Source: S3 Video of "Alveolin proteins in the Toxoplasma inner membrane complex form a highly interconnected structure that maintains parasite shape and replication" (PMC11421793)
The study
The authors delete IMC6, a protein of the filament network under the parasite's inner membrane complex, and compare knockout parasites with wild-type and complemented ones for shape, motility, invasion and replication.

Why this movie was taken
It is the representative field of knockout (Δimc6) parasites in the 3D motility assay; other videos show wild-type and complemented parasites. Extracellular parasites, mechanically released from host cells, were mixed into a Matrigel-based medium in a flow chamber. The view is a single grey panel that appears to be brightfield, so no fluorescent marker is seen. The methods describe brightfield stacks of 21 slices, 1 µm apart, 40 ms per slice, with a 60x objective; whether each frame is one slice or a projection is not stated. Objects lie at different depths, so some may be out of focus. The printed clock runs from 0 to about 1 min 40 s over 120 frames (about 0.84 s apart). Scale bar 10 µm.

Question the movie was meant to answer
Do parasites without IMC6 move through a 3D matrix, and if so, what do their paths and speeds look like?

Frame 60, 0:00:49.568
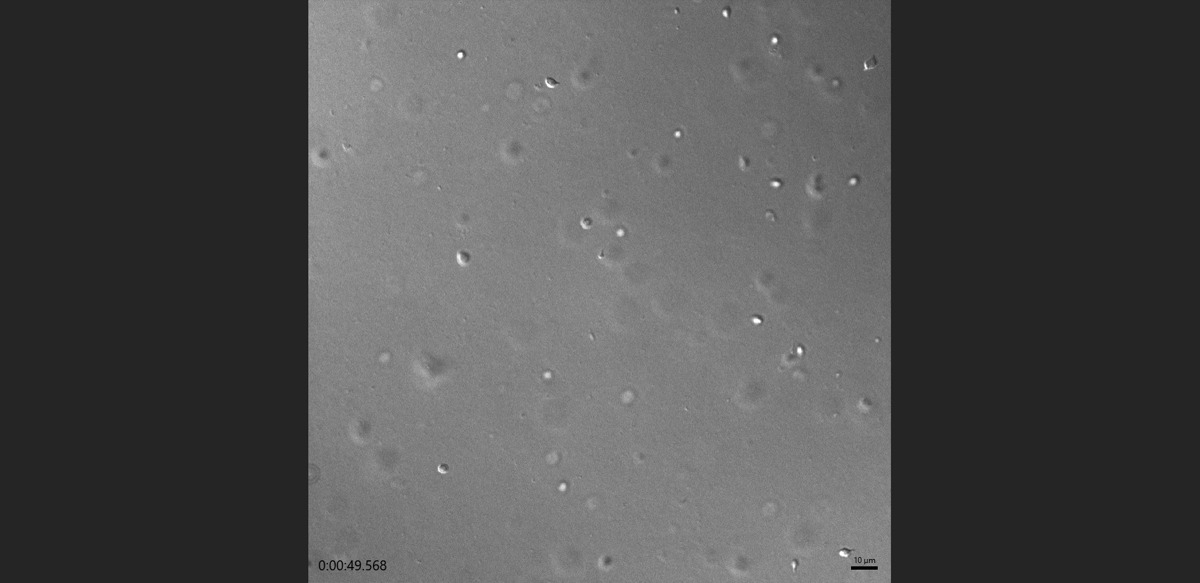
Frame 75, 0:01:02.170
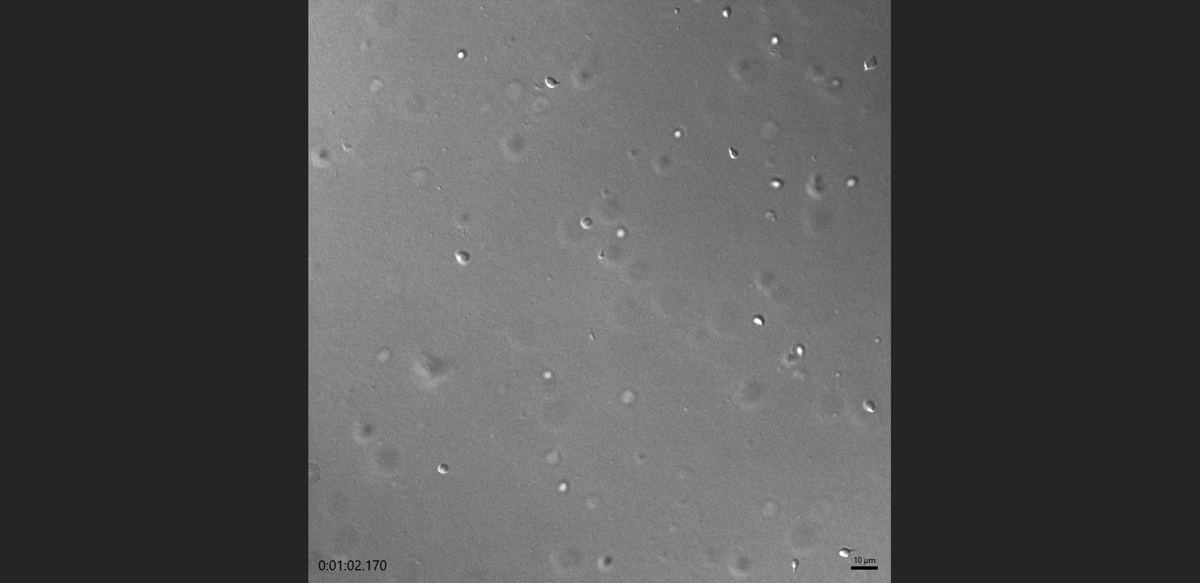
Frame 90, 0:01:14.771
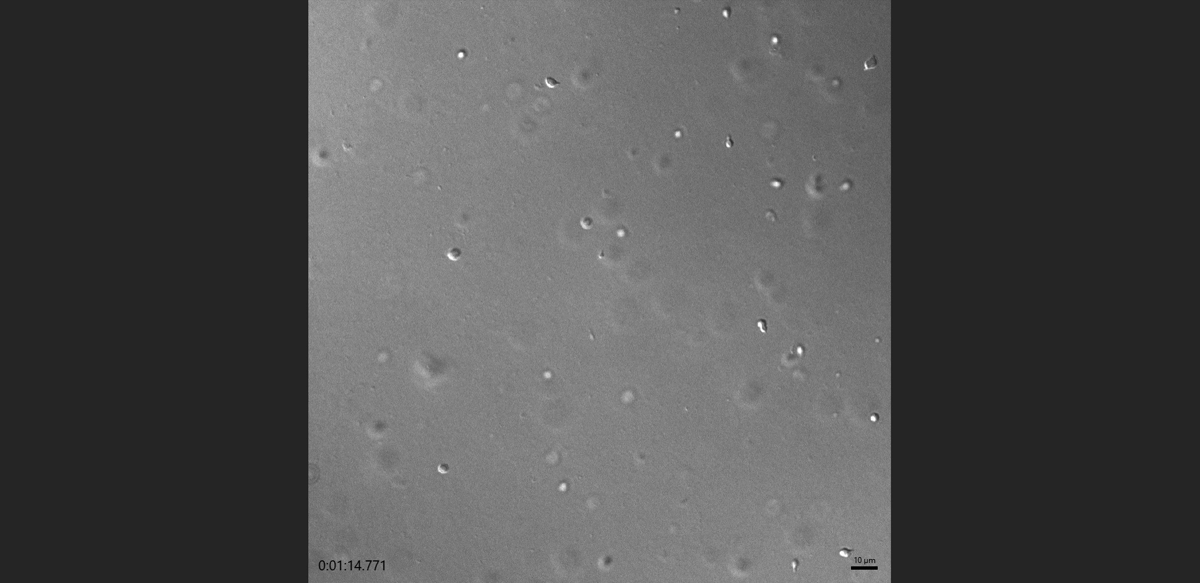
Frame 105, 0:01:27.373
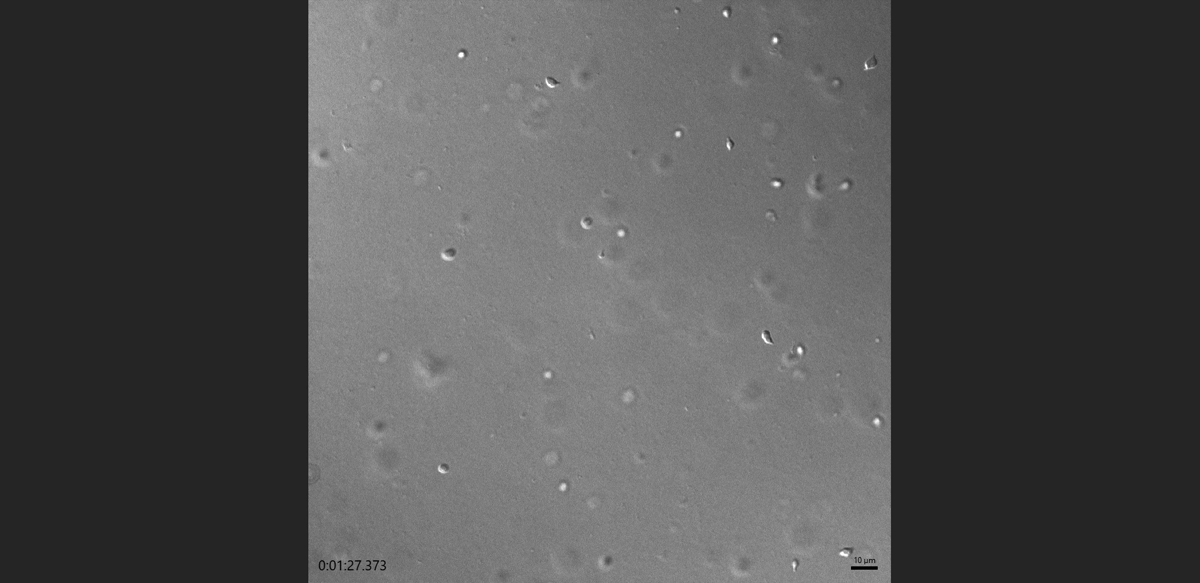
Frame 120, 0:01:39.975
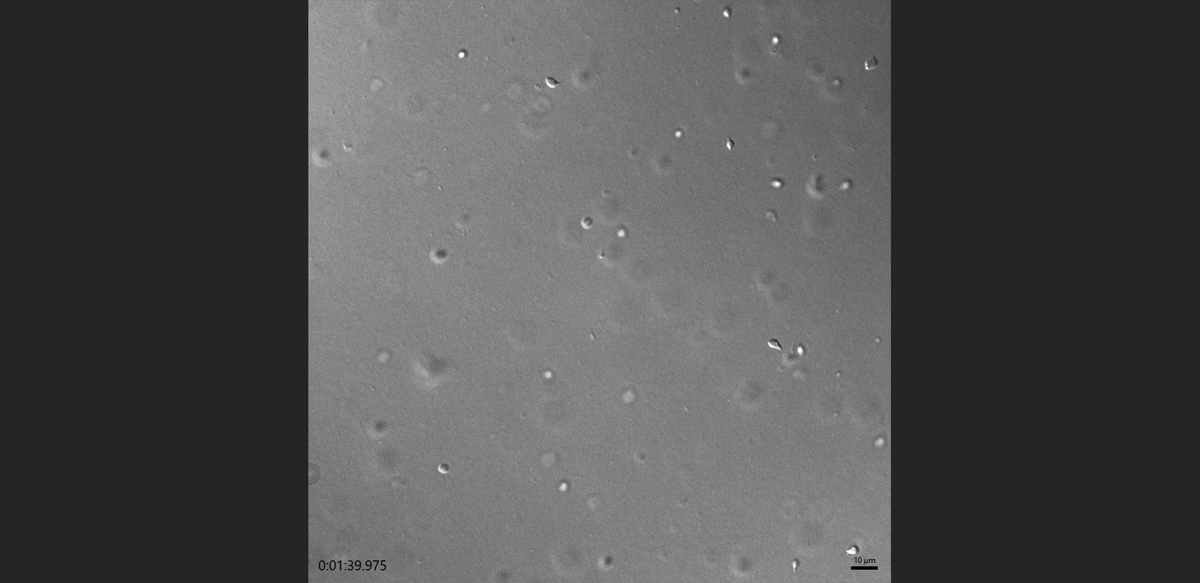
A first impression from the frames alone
A squat knockout parasite passes through a waist that stays fixed in the gel. Seen: a cell that had been still pushes out a thin tip at about 66 s. The tip swells into a front lobe ahead of a narrow waist, the rear lobe shrinks, and the body jumps forward at about 78 s. The notes find the waist nearly stationary. Known: wild-type cells pull themselves through stationary rings of attachment, and cells lacking myosin A or MIC2 were not seen to form them. Inference: a ring-like grip and its motor coupling probably survive loss of IMC6, even in a cell with abnormal shape. A gel pore could give the same shape.

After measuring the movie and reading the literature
One IMC6-less parasite threads through a fixed waist
One squat parasite lacking the skeleton protein IMC6 moved through gel by sliding through a narrow waist that stayed almost still in the gel, as normal parasites are known to do, but whether the parasite grips the gel there was not tested.

What is missing comes first. Nothing here shows that the parasite grips the gel: my attempt to read matrix pull from background texture failed its wild-type control, and no actin, adhesin or inhibitor data exist. Nor is there a count of knockout cells that do this. The result is one measured cell.

Toxoplasma tachyzoites in gel are known to pass through a ring of attachment that stays where it formed and pinches the body. All 99 wild-type parasites analysed did so; moving cells lacking MyoA or MIC2 did not. Does a squat cell lacking IMC6?

In this cell the shape cycle is there. A thin tip appears at frames 79-81. The waist, seen in 13 of 13 frames from 81 to 93, stays within about 0.5 um while tip, centroid and rear advance about 3 um, and the share of the cell ahead of it rises from 0.06 to 0.70. Neighbours barely drift. The body then jumps. A repeat in which the notch was free to wander gave a slope of 0.23 (0 fixed, 1 carried along). A second narrowing follows about 4.6 um ahead, but its free-tracking slope was 0.76, so its fixity is weaker. The authors' S5 Video is the same cell enlarged; there two narrow places 4.7 um apart exceed anything a rigid body moved along the same track would leave, though free tracking gave 0.53.

Repetition is unproven. S4, another knockout cell, moves in four steps with visible necks, but automatic tracking found 0 of 4 waists fixed. It also failed on both wild-type events, which are expected to be fixed, so this neither proves nor refutes S4. S6 shows no cycle.

The timing matches wild type: passages near ten seconds, slow then fast, then renewal. The source paper reports normal MIC2 secretion in the knockout, so the adhesin needed for constriction is available. The likeliest reading is therefore that the ordinary constriction cycle ran in this cell without IMC6. A gel pore, or a pore plus grip, remains possible.

The source paper reports tracks, speeds and helicity, shows this cell as an abnormal trajectory, and in the parts I read does not mention the waist. I found no printed constriction data for an alveolin knockout. It is a new case of a known behaviour, in one cell. Counting constrictions per body length in knockout and complemented cells, with force mapping, would decide it.

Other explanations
1. Pre-existing gel pore, or a mix of pore and grip (about 18%). FOR: same outline; no inward pull was measured, and S4 texture fits were outward, as a pore would give (-0.048, -0.113, -0.049, -0.127 um), though that test failed its wild-type control. AGAINST: two narrowings about a body length apart, each starting at the tip; in wild type inward fibrin displacement argues against pores (literature). Not excluded.
2. Rigid abnormal pear shape sliding along (about 2% for the first waist). AGAINST: share ahead of the waist goes 0.06 to 0.70, unanchored slope 0.23, envelope dips beyond rigid motion. For the second waist alone it is less firmly excluded (slope 0.76).
3. DIC shading or focus change (about 4%). FOR: the cell changes focus and shear hides one edge. AGAINST: notch present over 13 frames, several thresholds, and in enlarged S5.
4. Drift or flow (<1%): neighbours still.

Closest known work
PMC9839348 (Stadler 2022, opened in part) is the nearest. Same: apical, stationary, periodic constriction in Matrigel, speeding up past halfway; all 99 wild-type parasites analysed made at least one per body length. Different: it shows inward matrix force, which I could not; its mutants in the passages read are TgMyoA (0 of 18 moving cells constricted) and TgMIC2 (none, n=36). Left as new: one IMC6 knockout cell that shows the shape cycle.
PMC13175489 (IMC1 knockout; opened by keyword): no hit for constriction or 3D motility.
PMC11934331 (bradyzoite motility; opened by keyword): no hit for constriction.
PMC3402405 (Plasmodium IMC1h) and PMC3906025 (TgPhIL1): abstract openings only; altered motility, no constriction mentioned there.

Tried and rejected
1. Principal-axis profiles and hull notches: unstable because DIC hides one edge.
2. Matrix-pull test: injected 0.10 um shifts recovered as 0.05-0.09; wild-type control gave opposite signs (0.113, -0.279). S5 -0.024 and 0.016 (null sd ~0.03); S4 outward. Not usable either way.
3. Curved-path kymographs: stair-step clear in S4, waist smeared; no waist found automatically in S4 or S5, two isolated frames in S2.
4. Unanchored notch tracking beyond this cell: S4 slopes 2.04, 1.67, 0.55, 0.55; wild type 1.23, 1.08; S6 1.19. As wild-type waists are known to be fixed, the tracker fails on these cells (picks switch between notches), so S4 stays unproven rather than refuted. I withdrew my earlier statement that S4 is a clear second case.
5. Envelope test elsewhere: deepest dip beats the rigid maximum in S4 (0.66 vs 0.47), S2 (1.15 vs 0.91) and also S6 (1.07 vs 0.74), where no waist cycle is seen; so on curved or turning paths it is not specific and is not counted.
6. Other movers in this field: left and centre cells shorten or lose focus; upper-right cell is two-lobed at frames 78-92 but too small. An earlier crop missed the left cell.

